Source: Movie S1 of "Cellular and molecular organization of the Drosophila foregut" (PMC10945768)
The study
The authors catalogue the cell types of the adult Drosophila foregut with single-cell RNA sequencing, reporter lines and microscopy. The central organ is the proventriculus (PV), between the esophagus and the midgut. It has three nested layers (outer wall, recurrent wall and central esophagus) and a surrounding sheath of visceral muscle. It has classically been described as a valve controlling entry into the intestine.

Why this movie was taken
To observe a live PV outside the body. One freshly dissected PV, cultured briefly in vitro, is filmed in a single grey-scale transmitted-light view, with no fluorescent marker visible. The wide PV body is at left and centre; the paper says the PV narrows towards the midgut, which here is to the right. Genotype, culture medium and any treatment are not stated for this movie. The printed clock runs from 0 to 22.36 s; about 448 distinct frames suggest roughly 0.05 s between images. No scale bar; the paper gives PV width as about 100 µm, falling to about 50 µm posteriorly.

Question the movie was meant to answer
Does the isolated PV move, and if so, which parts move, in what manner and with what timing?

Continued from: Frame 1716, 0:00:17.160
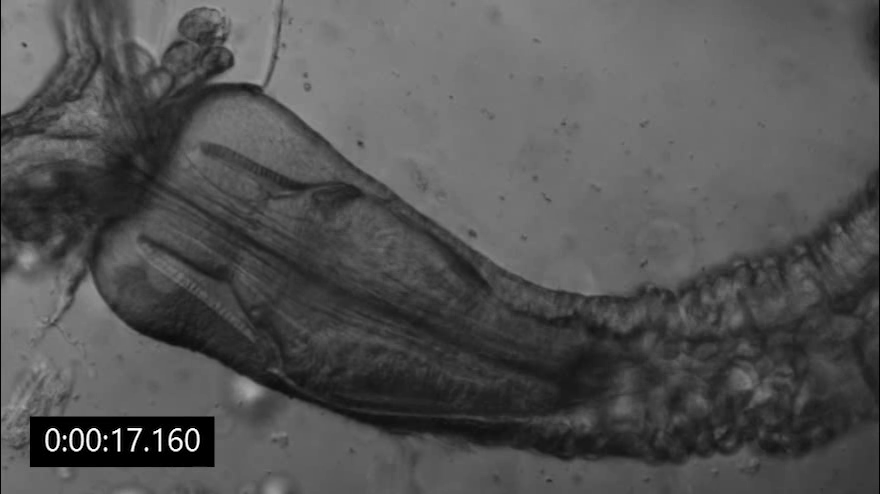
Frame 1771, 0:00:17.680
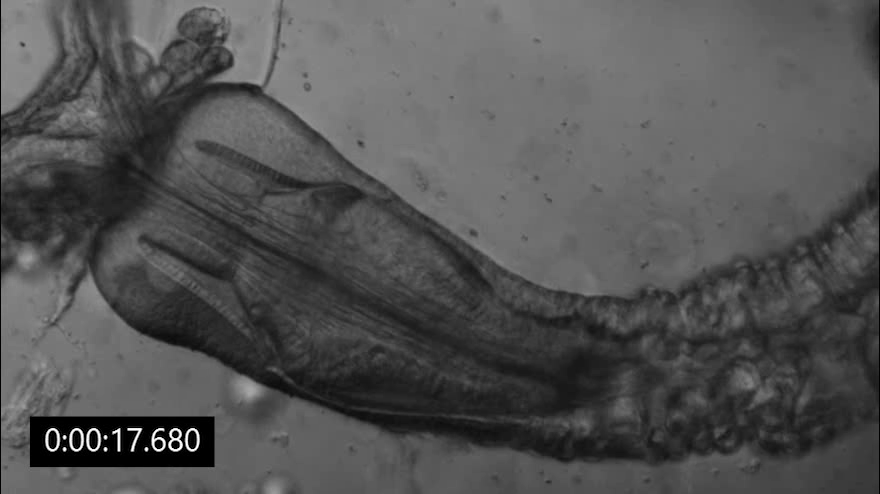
The proventriculus reaches the peak of its strong pull and then lets go quickly. The opposite fold advances another half micrometre or so to about 17.25 s, then recoils by about 2 µm before 17.68 s. The central esophagus and the tissue stalk at the entry slide back with it over the same time, so they relax together, and the outer wall on that side recovers about half of its inward shift. Elastic strain in the folded epithelium and cuticle probably drives so fast a return.

Position recovers sooner than form. The esophageal striations are still partly rearranged at 17.68 s, and the wedge at the opposite junction is thinnest near 17.4 s and only starts to thicken afterward. On the kinked side the epithelium just behind the boundary is rumpled and the boundary is still displaced. Some muscle may remain contracted there, although tissue rolled out of focus would look similar.

The midgut narrows by about a micrometre through this phase, a weaker and later contraction than with earlier beats, so its timing is only loosely tied to that of the proventriculus.

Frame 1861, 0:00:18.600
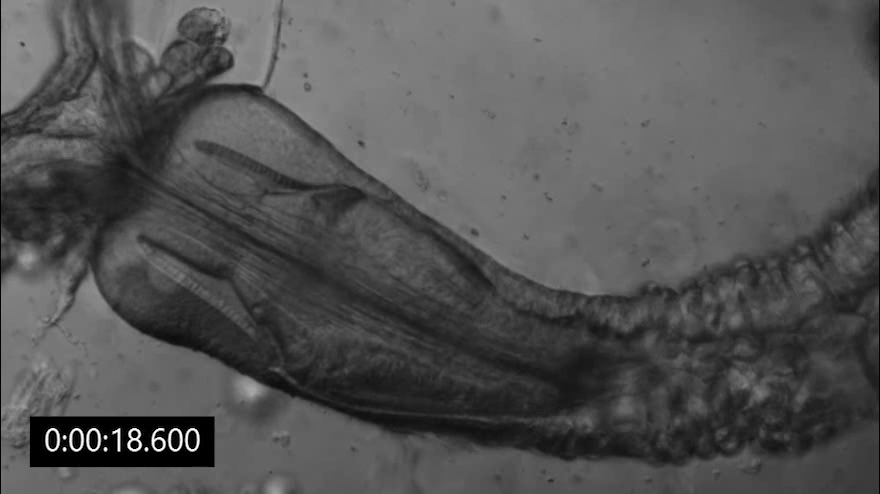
The proventriculus finishes relaxing from the strong pull and then begins its next twitch. Both fold tips and the esophagus ease another half micrometre toward the esophageal entry by about 18.2 s and rest there. The esophageal striations return close to their resting pattern over the same time, so tension in the esophagus and the folds fades together. The small rounded bulge reappears along the kinked boundary and the epithelium behind it smooths. The wedge at the opposite junction is still thinner than at rest, so recovery of the fold is not quite complete.

From about 18.5 s the core jumps again: by 18.60 s the folds and esophagus have moved about half a micrometre toward the midgut. This is about 1.5 s after the beat expected during the pull, so the large contraction did not stop or reset the rhythm in any obvious way.

The midgut re-widens throughout and is still at its widest at 18.60 s, with its cells drifted back toward the proventriculus. Here the proventriculus starts its twitch slightly before the midgut does.

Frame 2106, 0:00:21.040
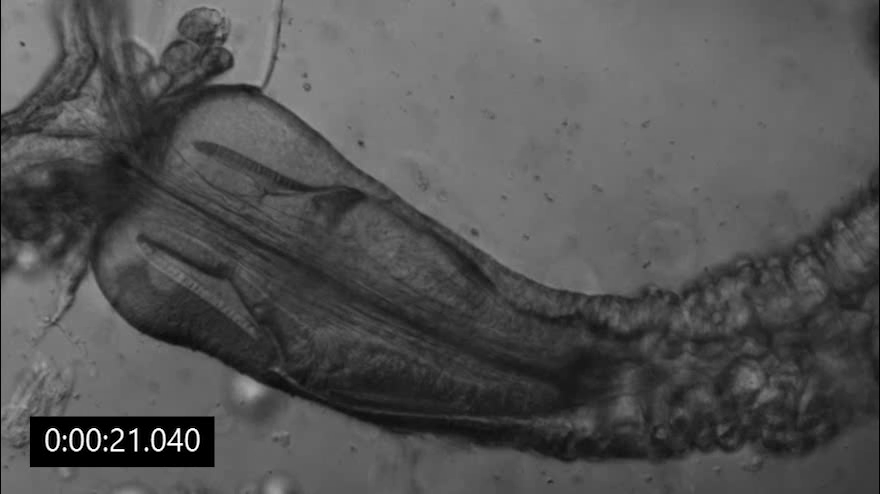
The proventriculus keeps up its regular beat without any larger pull. The twitch begun near 18.6 s peaks and recoils, and two more follow at about 19.7 and 20.8 s. Each carries both folds and the esophagus roughly half a micrometre toward the midgut, briefly alters the esophageal striations, and relaxes within about half a second. Intervals of about 1.2 and 1.1 s are the shortest so far, so the pace has quickened slightly while the excursions stay small. The outer wall moves by only a few tenths of a micrometre.

The midgut beats in step. Its wall narrows by about 2 µm with each of the later two twitches and re-widens between them. One bright cell or pocket looks rounder at about 20.2 s and again at 21.04 s, when the wall is narrow, and less so at 20.64 s, when it has widened, as expected if circular muscle squeezes the epithelium once per beat.

One midgut contraction for each twitch supports coupling, by shared pacing or by mechanical pull. The fold's slower contraction is the movement that does not follow this clock.

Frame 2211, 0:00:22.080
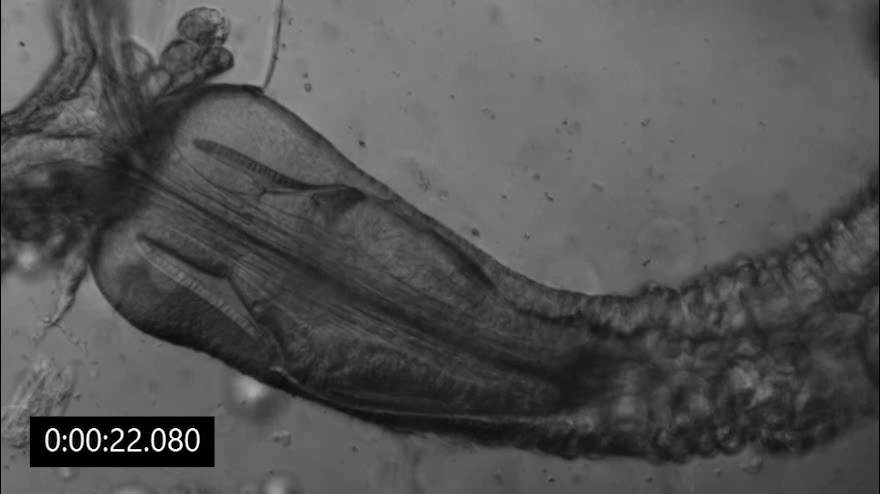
The proventriculus relaxes after its last twitch and then rests, with no further beat or pull by 22.08 s. The folds and esophagus fall back toward the esophageal entry by 21.4 s, slightly past their resting place on the fold side, and creep back by a few tenths of a micrometre. The esophageal striations draw out again into the straighter, parallel lines they show at rest, and the fan of fine striations beside the inner end of the kinked fold is part of that resting pattern. Muscle tension there has probably fallen rather than risen.

The midgut relaxes later, as after earlier beats. Its wall stays narrowed until about 21.4 s, then re-widens by about 2 µm by 22.08 s as its cells drift back toward the proventriculus. The bright rounded pocket loses its outline as the squeeze eases.

About 1.3 s have passed since the last twitch, within the usual range of 1.1 to 1.7 s, so the next is due. Whether these movements would open or close the valve cannot be judged without food passing through.

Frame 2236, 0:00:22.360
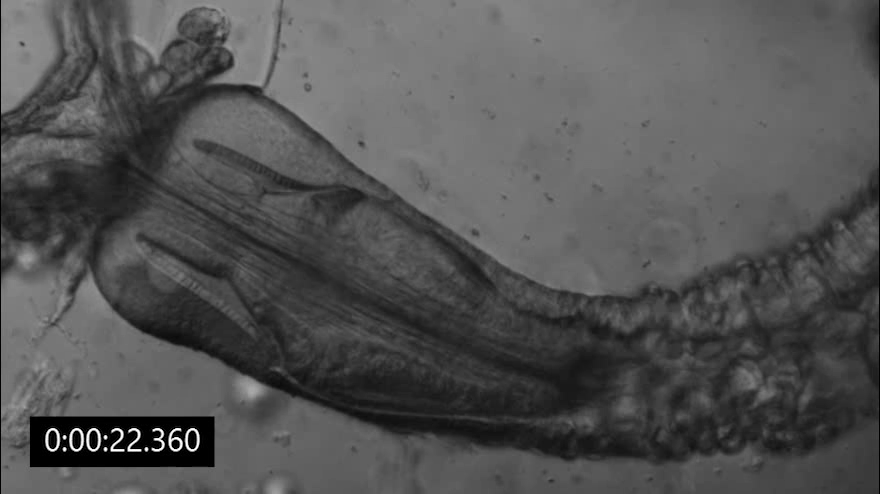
The proventriculus is just starting another twitch as the movie ends. Through about 22.2 s its folds and esophagus are at rest, with the striations in their resting pattern. In the last tenth of a second the esophagus, the inner end of the kinked fold and the tissue stalk at the entry begin to move toward the midgut, by only about 0.2–0.3 µm so far. This falls about 1.4 s after the previous beat, the usual spacing. The outer wall hardly moves, and no one-sided pull has begun.

The midgut is slightly ahead this time. By 22.32 s its wall has started to narrow and its cells have moved several tenths of a micrometre away from the proventriculus, before the esophagus has shifted visibly, and its bright pocket rounds up again. In other beats the proventriculus moved first, so neither region consistently leads. Two coupled pacemakers, or one that excites both with a variable delay, would fit better than a wave always travelling in one direction.

The recording stops before this twitch reaches its peak.

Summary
The proventriculus nests the esophagus, recurrent wall and outer wall within visceral muscle. Isolated, it makes two kinds of movement. The first is a regular twitch: 17 times in 22 s, every 1.37 s on average (range about 1.1–1.7 s), the esophagus and both folds jump roughly 0.5–1.5 µm toward the midgut within about 0.15 s and recoil over half a second or so. The tissue stalk at the esophageal entry slides with them. Each twitch is matched by a midgut contraction, in which the wall just behind the organ narrows by about 2 µm and then slowly re-widens.

The second is a slower, one-sided pull lasting roughly half a second. I counted six, beginning near 2.0, 3.1, 6.6, 10.9, 12.65 and 16.8 s. One fold slides 1–2.5 µm toward the midgut, and in the stronger pulls the tissue behind it moves the other way. The kinked fold led four, and the opposite fold led those at 6.6 and 16.8 s. The outer wall usually moves half a micrometre or less, but was drawn in by about 1 µm in the strongest pull, at 17.2 s. Tissue returns close to its resting shape, which argues against progressive collapse. Sizes rest on the published organ width, because there is no scale bar.

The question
The movie answers it well for this organ. The isolated proventriculus moves, so intact brain connections are not required, although local ganglia may remain. The inner folds and esophagus move most, and the outer wall least. Timing has two parts: a fairly regular beat of about 44 per minute (for example 8.54, 10.06, 11.40, 12.86 and 14.22 s) and irregular one-sided pulls 1–4 s apart. Esophageal striations gather briefly with each twitch and longer with strong pulls, with no sustained tightening outside these. One optical section cannot separate contraction from tissue passing through focus, identify the muscle or its trigger, or show whether the valve opens. One organ cannot establish what is typical.

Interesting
1. The proventriculus and midgut beat one for one, yet neither always leads: the proventriculus starts about 0.1 s earlier near 10.0 s, and the midgut slightly earlier near 22.3 s. Two coupled pacemakers, or one with variable delay, could explain this. Confidence is high for matched beats and low for the mechanism. The attached crop is a less likely source, since isolated crop pumps contract about 19 times per minute [PMC5363830]. Recording before and after cutting the midgut away, with and without tetrodotoxin, would test it.

2. One-sided pulls bring tissue together from both ends of the fold, on alternating sides (3.4, 7.0, 13.1, 17.2 s), mostly beginning while the midgut is relaxing. Muscle is probably activated in sectors around the circumference rather than as one ring. Confidence is moderate, because tilt could mimic some of this. Fast volumetric imaging of muscle GCaMP would test it.

3. The beat continues through the strong pulls with no obvious reset, so the two movements may have separate control. Confidence is moderate to low with six pulls. In larvae, contractions in the nerve-driven part of the esophagus often fail to spread into its muscle-driven part [PMC7616834], so local gating of a shared rhythm is another possibility. Longer recordings with calcium imaging of both muscles would separate these.

